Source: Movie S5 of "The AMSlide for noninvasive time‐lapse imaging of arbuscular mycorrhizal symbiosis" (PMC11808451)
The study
The authors build a 3D-printed, coverslip-bottomed chamber in which intact plants grow in sand with arbuscular mycorrhizal fungi, so that the same root regions can be imaged by confocal microscopy repeatedly without uprooting.

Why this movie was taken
To test the chamber with a plant other than rice. A root of Nicotiana benthamiana line GFP16C, colonised by the fungus Rhizophagus irregularis, is filmed in AMSlide 3. Green is mGFP5, expressed constitutively by the plant (not a mycorrhiza-specific marker); magenta is autofluorescence; overlap looks white. Single merged panel, maximum intensity projections. The clock is in days; the interval is not stated. The first and last usable frames both read 0 days, so the file may loop or show several views per time point. Scale bar 20 µm.

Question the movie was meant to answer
Can fungal structures inside root cells of this plant be followed over days, and what, if anything, changes in individual cells?

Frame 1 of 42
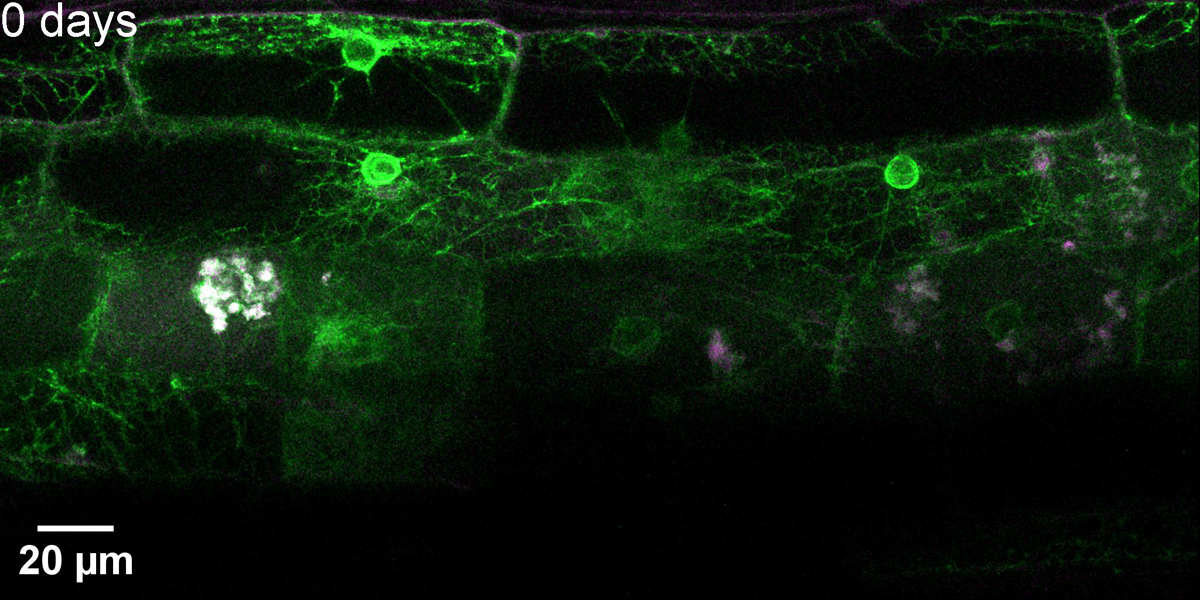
This is a living root of *Nicotiana benthamiana* that shares its cortex with *Rhizophagus irregularis*. In arbuscular mycorrhizas generally, hyphae pass between root cells, enter cortical cells and branch into arbuscules, which deliver phosphate and receive plant lipids and sugars across a plant-made membrane. Each arbuscule lasts only days before it collapses and is digested, while its host cell usually survives and can be recolonised. The chamber lets the same cells be revisited to follow that turnover.

At day 0 the outer cells look alive and uninfected. GFP, which in line 16C is known to be retained in the ER, outlines fine cortical networks, rings around nuclei and strands crossing large dark vacuoles. One inner cell holds a lobed cluster about 20 µm wide, bright in both channels, so much of its signal is probably autofluorescence rather than GFP alone. Its coarse, separate clumps suggest a collapsing or old arbuscule, but with no fungal marker this remains a guess. That cell also has a diffuse haze in both channels and no clear ER network, which could mean altered contents or simply greater depth. Fainter autofluorescent clumps in cells farther along the root may be older remnants or plant organelles such as plastids.

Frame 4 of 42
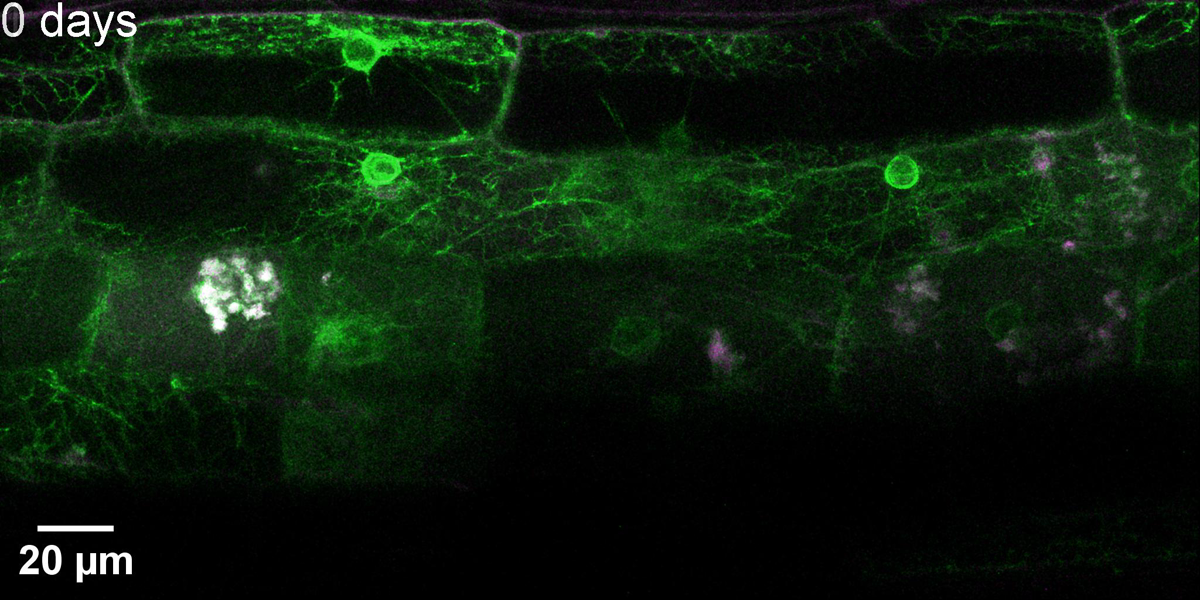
The root itself did not visibly change: the clock still reads 0 days, and the lobed cluster keeps every clump in place in its inner cell. The neighbouring cells match too, down to single ER tubules around the nucleus next to the cluster and the branched strand crossing the vacuole above it.

That sameness is informative. In living plant cells actin and myosin remodel ER tubules at about 0.3 µm per second (PMC7094074), so two separate scans would differ in fine detail. This is therefore the same scan held on screen, and it gives no evidence that the cluster is stable or that the ER has stopped moving.

A second image has begun to show through at about a sixth of full strength. Very pale nuclear rings now lie where there were none, one below the nucleus next to the cluster, one farther along the root and one in an outer cell, while the sharp day 0 rings dim slightly. The faint haze and spots belong to that incoming scan, not to new GFP or fungal growth. Whether the cluster is a collapsing arbuscule can be tested only once a later day appears alone.

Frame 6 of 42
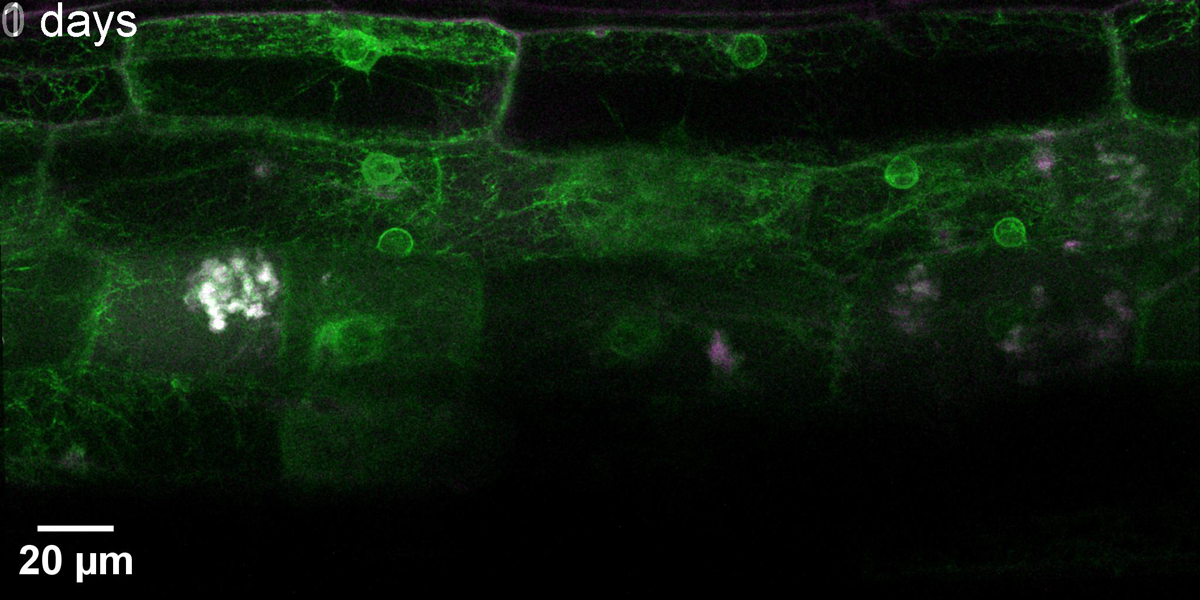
Between day 0 and day 1 the plant cells probably move their nuclei and rebuild their ER, as living root cells with active actin-myosin transport do. The movie fades one day into the next, with both digits overlapping on the clock, so this is a blend of two scans and the gradual brightening is not a biological rate. It also supports the reading that the day 0 scan was simply held on screen.

New ER-lined nuclear envelopes appear in an outer cell, near the cluster-bearing cell's border, and farther along the root, while the two sharp day 0 rings dim. A blurred, cone-shaped body with a strand running up from it, on the inner side of that outer cell, fades as well and is probably its day 0 nucleus. If each pair is one nucleus, they moved about 20 µm beside the cluster, 32 µm farther along and 31 µm in the outer cell within the day; the pure day 1 image must show whether the old ones vanish.

The lobed cluster gains faint edges on one side, away from the neighbouring cell with the blurred perinuclear signal. This could be a small shift or remodelling, but collapse cannot be judged from a blend.

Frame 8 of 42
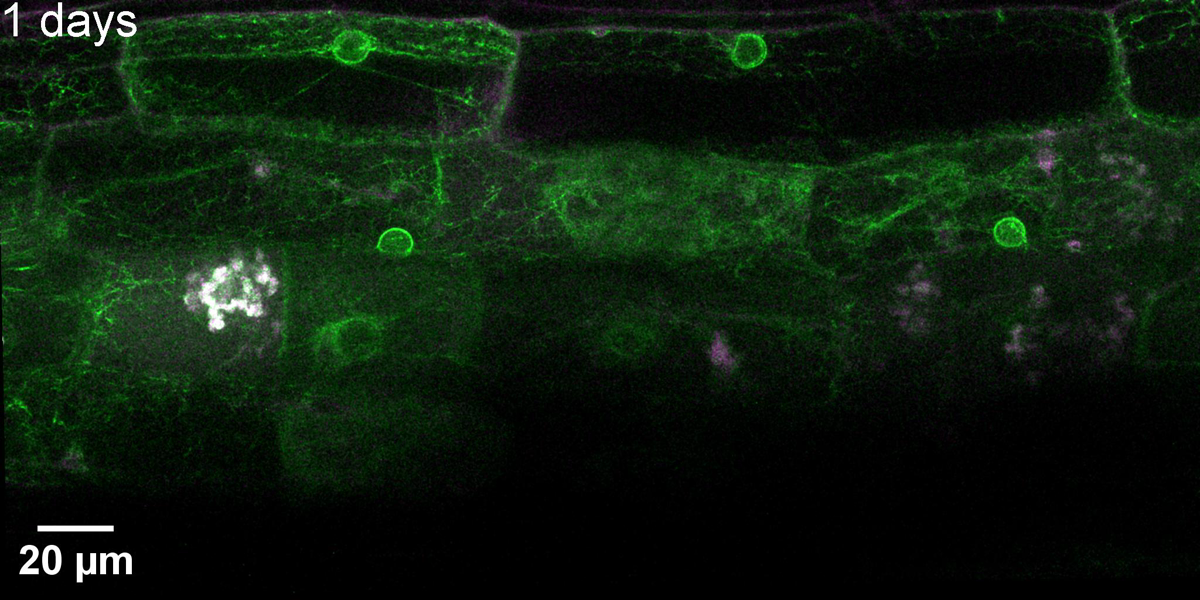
The plant cells reposition their nuclei while the cluster stays put in its cell. With day 1 now unblended, the old ER rings are gone and only the newer ones remain, so the nuclei probably moved about 20 µm beside the cluster, 32 µm farther along the root and 31 µm across an outer cell within the day. One now sits flattened against the border with the neighbour of the cluster-bearing cell. In other hosts, nuclei move towards sites of fungal entry, but no hypha is visible here and ordinary actin-driven movement would suffice. Near the root surface, another nucleus has lost its pointed cytoplasmic pocket and a new strand crosses the vacuole, so that cell is alive and active.

The cluster is largely the same object. Most of its dozen lobes are re-found within about 2 µm, and its dim centre was already there on day 0; the lower lobes now join into a continuous bar and a few faint lobes show at one edge. That stability suits a compacted, already collapsed arbuscule better than one actively growing.

Most weaker autofluorescent clumps hold their places, but not all: one brightens about fivefold in the cell above the cluster, one appears farther along and a small grain in the cluster's neighbour is lost. So some could be mobile plastids, or lie at depths sampled differently.

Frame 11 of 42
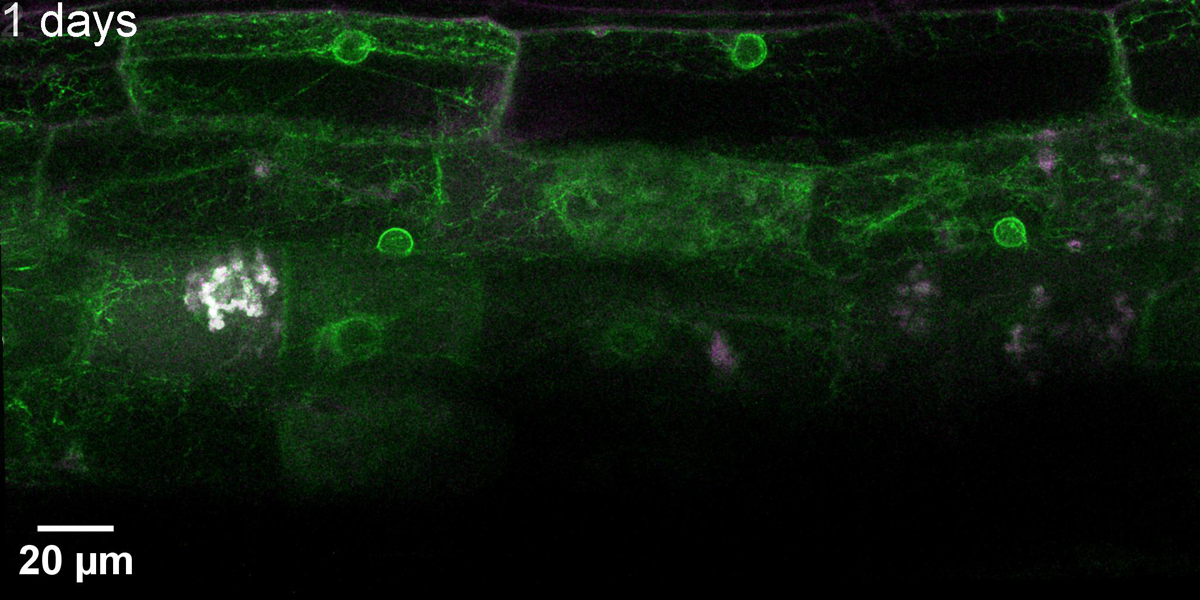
The root cells show no biological change here: the clock still reads day 1, and the flattened nucleus, the strand crossing the outer vacuole and the ER tubules beside the cluster all keep the same shapes. Live ER would not hold its fine pattern through a second scan, so this is the day 1 scan still on screen, as happened at day 0. It says nothing about whether the cluster or nuclei were stable.

The next scan is beginning to show through, at roughly a sixth of full strength. A pale nuclear ring appears in the cell above the cluster and another beside the nucleus farther along the root, while the day 1 rings dim slightly in step, as expected of two superimposed scans rather than of new nuclei. The same mixing adds a little signal in both channels to the deeper cell beyond the cluster's neighbour and softens the cluster's lobes. None of this is yet GFP accumulation, fungal growth or arbuscule breakdown; the incoming scan has to be seen alone before the cluster's lobes can be compared.

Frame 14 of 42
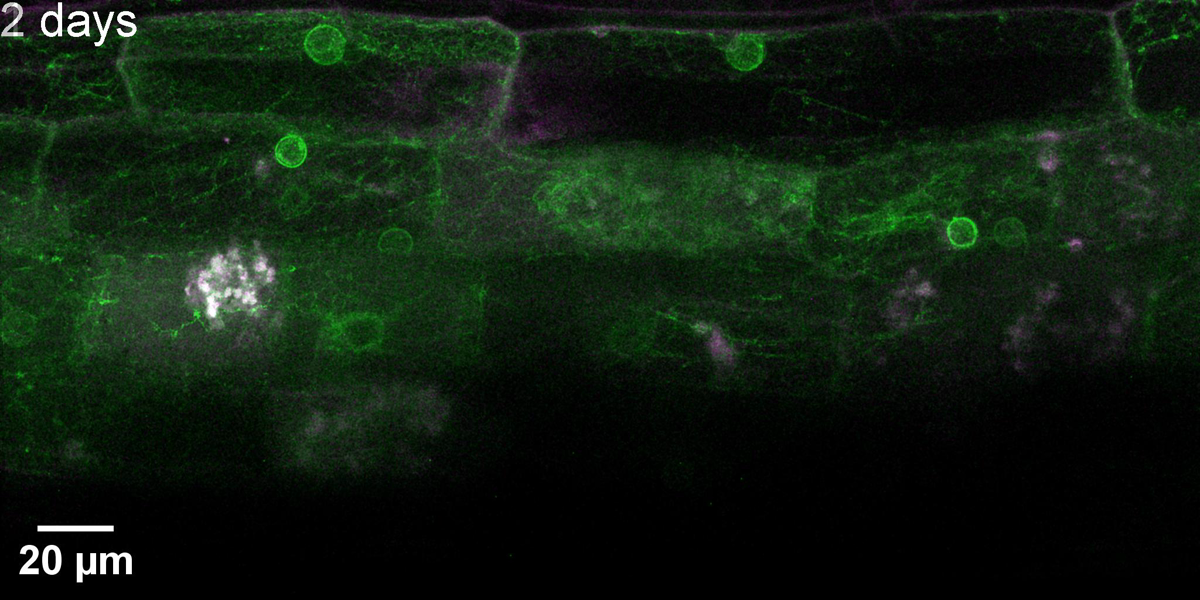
The plant cells move their nuclei again between day 1 and day 2, so yesterday's positions were temporary. Day 1 is still fading out beneath day 2, but the pairings are clear. In the cell bordering the cluster-bearing cell, the flattened nucleus dims as a round one appears about 37 µm away, near the opposite long wall. The nucleus farther along the root shifts about 13 µm and one near the surface about 7 µm, while its neighbour barely moves. Departure from the border argues against lasting recruitment towards the cluster; ordinary actin-driven movement suffices.

The cluster stays anchored at similar width, and its main lobes can be paired with those of day 1. They look finer and more separate, while the dim centre remains. Slow shrinkage of already compacted branches could do this, but focal depth and blending remain possible.

The clearest new signal is deeper. The cell beyond the neighbour with the blurred perinuclear ring changes from smooth haze to a mottled body, and its autofluorescence roughly doubles while the neighbour's changes little. A signal shared by both channels points to autofluorescent material rather than ER alone, perhaps a fungal structure, or one only now within the sampled depth. Pure day 2 must decide.

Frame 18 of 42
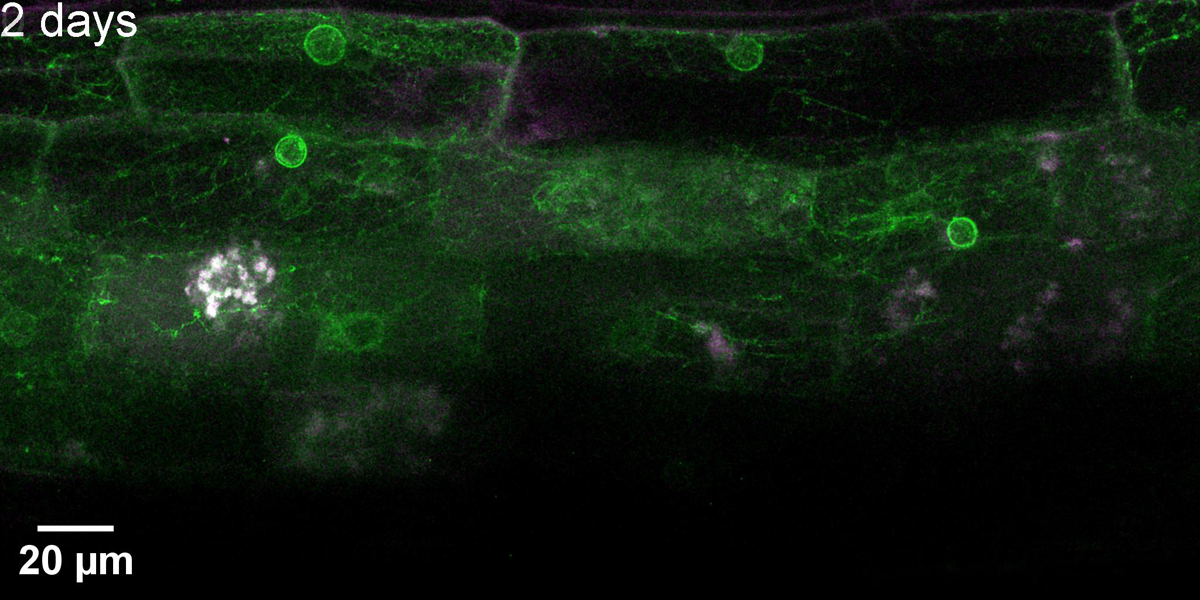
The plant cells' nuclear moves hold up: with day 1 gone, the flattened nucleus at the border and the old ring farther along the root have both vanished. A second, faint nuclear ring lies in the same projected area above the cluster, so cells overlap in depth and the pairings are probable rather than certain. The ER otherwise keeps one pattern, a single day 2 scan held on screen. By the end of the hold day 0 is already returning beneath it, so the soft GFP patch in the cell above the cluster is the ghost of that cell's day 0 nucleus.

On day 2 alone, the cluster's main lobes are still in place and its width is still about 24 µm, but its brightest part covers about 20% less area than on day 0 (about 108 against 135 µm²), although diffuse autofluorescence rose in other cells. That fits slow shrinkage of a collapsed arbuscule, with sampling depth the main alternative. A branched GFP strand with a thickened node lies beside it. If it belongs to the host cell rather than one overlapping it, that cell keeps organised ER and is probably alive.

The deeper cell now holds a mottled body whose autofluorescence is about three times that of day 0 and whose two channels share one pattern. It is the best candidate here for a newly formed or newly collapsing fungal structure, unless it only came into the sampled depth.

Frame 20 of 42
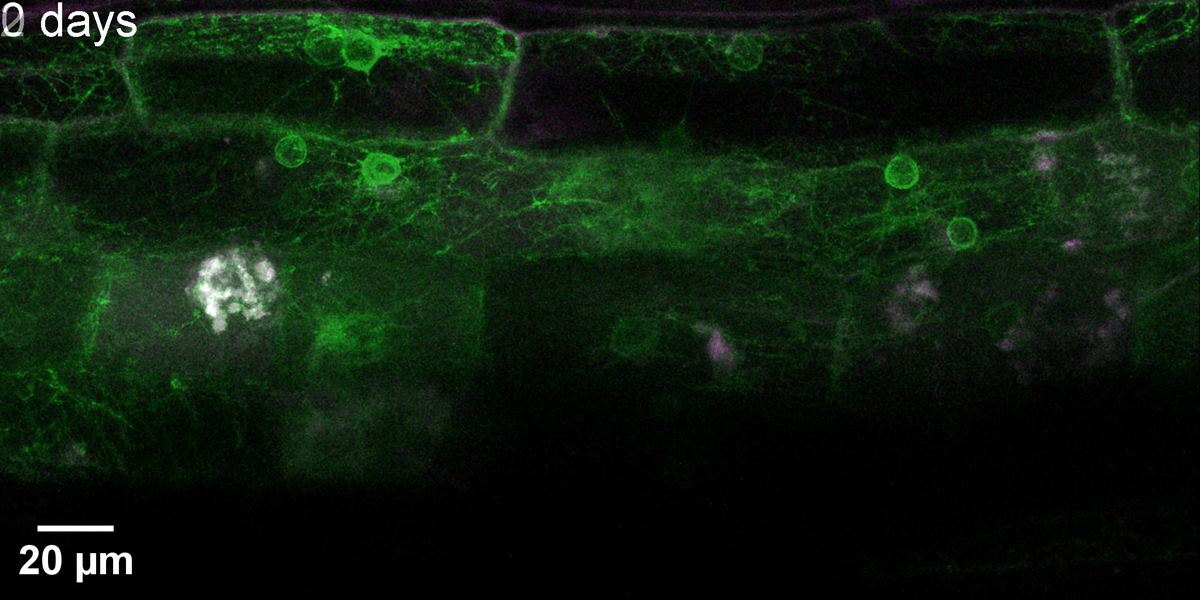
The root is probably not advancing here: the overlapping clock digits and returning day 0 landmarks show the movie looping, so cluster thickening and nuclear jumps run backwards and are not regrowth or recovery.

The blend does allow a direct two-day comparison. Read forward, the nucleus in the cell bordering the cluster-bearing cell ends about 24 µm from its day 0 position, the one farther along the root about 23 µm, and the one near the surface about 10 µm. The star-shaped perinuclear ER of day 0 becomes a smooth ring by day 2, as expected when a living cell rearranges the strands around its nucleus.

The cluster stays anchored, but its returning day 0 lobes are thicker and include clumps at its inner edge that are faint on day 2. Partial breakdown is therefore possible. However, the cell on its inner side also regains a sharp ER network, suggesting that the scans sampled different depths, so collapse remains unproven.

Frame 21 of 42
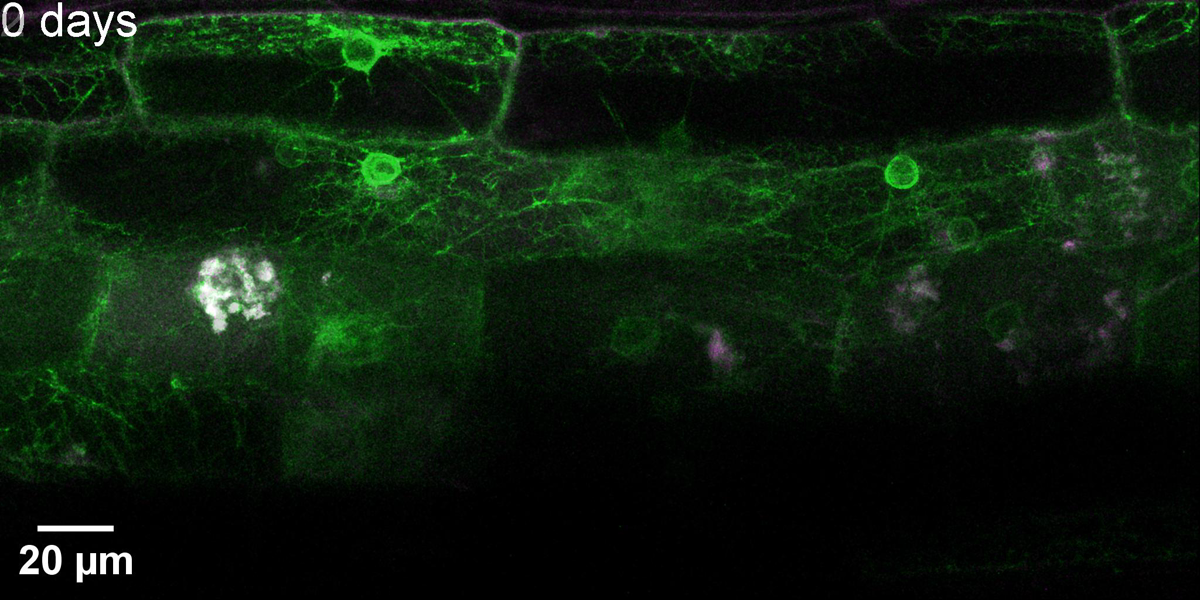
The root cells make no new move here. The loop is almost back to day 0, so the fading day 2 nuclear rings in the cell bordering the cluster-bearing cell, near the surface and farther along the root show the same displacements in reverse, and their dimming is not a biological rate.

The useful difference lies beside the cluster. The branched GFP strand with its thickened node nearly disappears with day 2, so it was not in the day 0 scan in this form. Read forward, the host cell may have built a new ER-rich strand by day 2, which would suit a living, reorganising cell. A strand from an overlapping cell, or a different depth, could look the same.

The cluster's thick lobes and inner-edge clumps stay bright as day 2 fades, confirming that they belong to day 0. Their later weakening still allows partial arbuscule breakdown, but the nearly unchanged overall width shows no clear collapse.

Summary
In arbuscular mycorrhizas generally, cortical cells host branched fungal arbuscules for some days, then digest them and usually survive. This movie contains three scans, days 0, 1 and 2, each held on screen and joined by fades; the whole sequence then plays a second time unchanged.

The plant cells were visibly reorganising. ER-retained GFP shows the nucleus of the cell bordering the cluster-bearing cell about 20 µm away by day 1, against the wall of the cluster cell's neighbour, then about 37 µm off near the opposite wall by day 2. A nucleus farther along moved about 32 and 13 µm, and one probably crossed an outer cell, about 31 µm, by day 1. One surface cell's star-shaped perinuclear ER became a smooth ring. Actin-myosin transport is the likely cause.

The lobed cluster, probably a collapsed arbuscule, stayed anchored and about 24 µm wide. Most lobes can be re-found on all three days around a centre that was always dim, but its brightest area shrank about 20%. By day 2 a mottled body, bright in both channels, appeared in a deeper cell. Most weaker autofluorescent clumps held their places; a few appeared or vanished by day 1.

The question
The movie answers partly. The same cells, and one probable arbuscule, can be re-found over two days: the unblended frames 1, 8 and 15 show matching walls and an anchored cluster. They also show clear change within single cells, mainly moved nuclei and rebuilt ER.

Fungal turnover is suggested, not resolved. If the movie is S5, its caption names arbuscule growth and collapse. The best candidates are the shrinking cluster and the deeper cell, whose autofluorescence tripled. But ER sharpness and haze also differ between scans, so sampling depth could contribute to both, and no fungal marker identifies either. The loss is slight beside the paper's companion rice movie, where cell-filling arbuscules shrink to clumps within a day; this cluster may therefore have collapsed before filming. Frames 4-7, 11-14 and 18-21 are blends and carry no biological rates.

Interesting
1. A cell beyond the cluster's neighbour, nearer the surface, has hazy GFP on day 0, fills almost wall to wall on day 1 and looks granular on day 2 (frames 1, 8, 15). Its GFP rises a little, but its autofluorescence more than doubles and stops sharply at the cell walls. That could be a filling arbuscule in ER-rich cytoplasm, stress, or depth. Low confidence; test with depth-matched stacks and a fungal or periarbuscular-membrane marker.

2. The bordering cell's nucleus visits the wall of the cluster cell's neighbour on day 1 and leaves by day 2. The movement is fairly certain, but a response to the fungus is a guess. Hourly imaging of colonised and uncolonised roots, with actin inhibition, would test it.

3. Diffuse autofluorescence appears beside the cross-wall between two surface cells, mainly on one side on day 1 and strongly on both by day 2. It could be phenolics, an overlying hypha or altered focus. Low confidence; spectral imaging and a fungal stain would separate these.

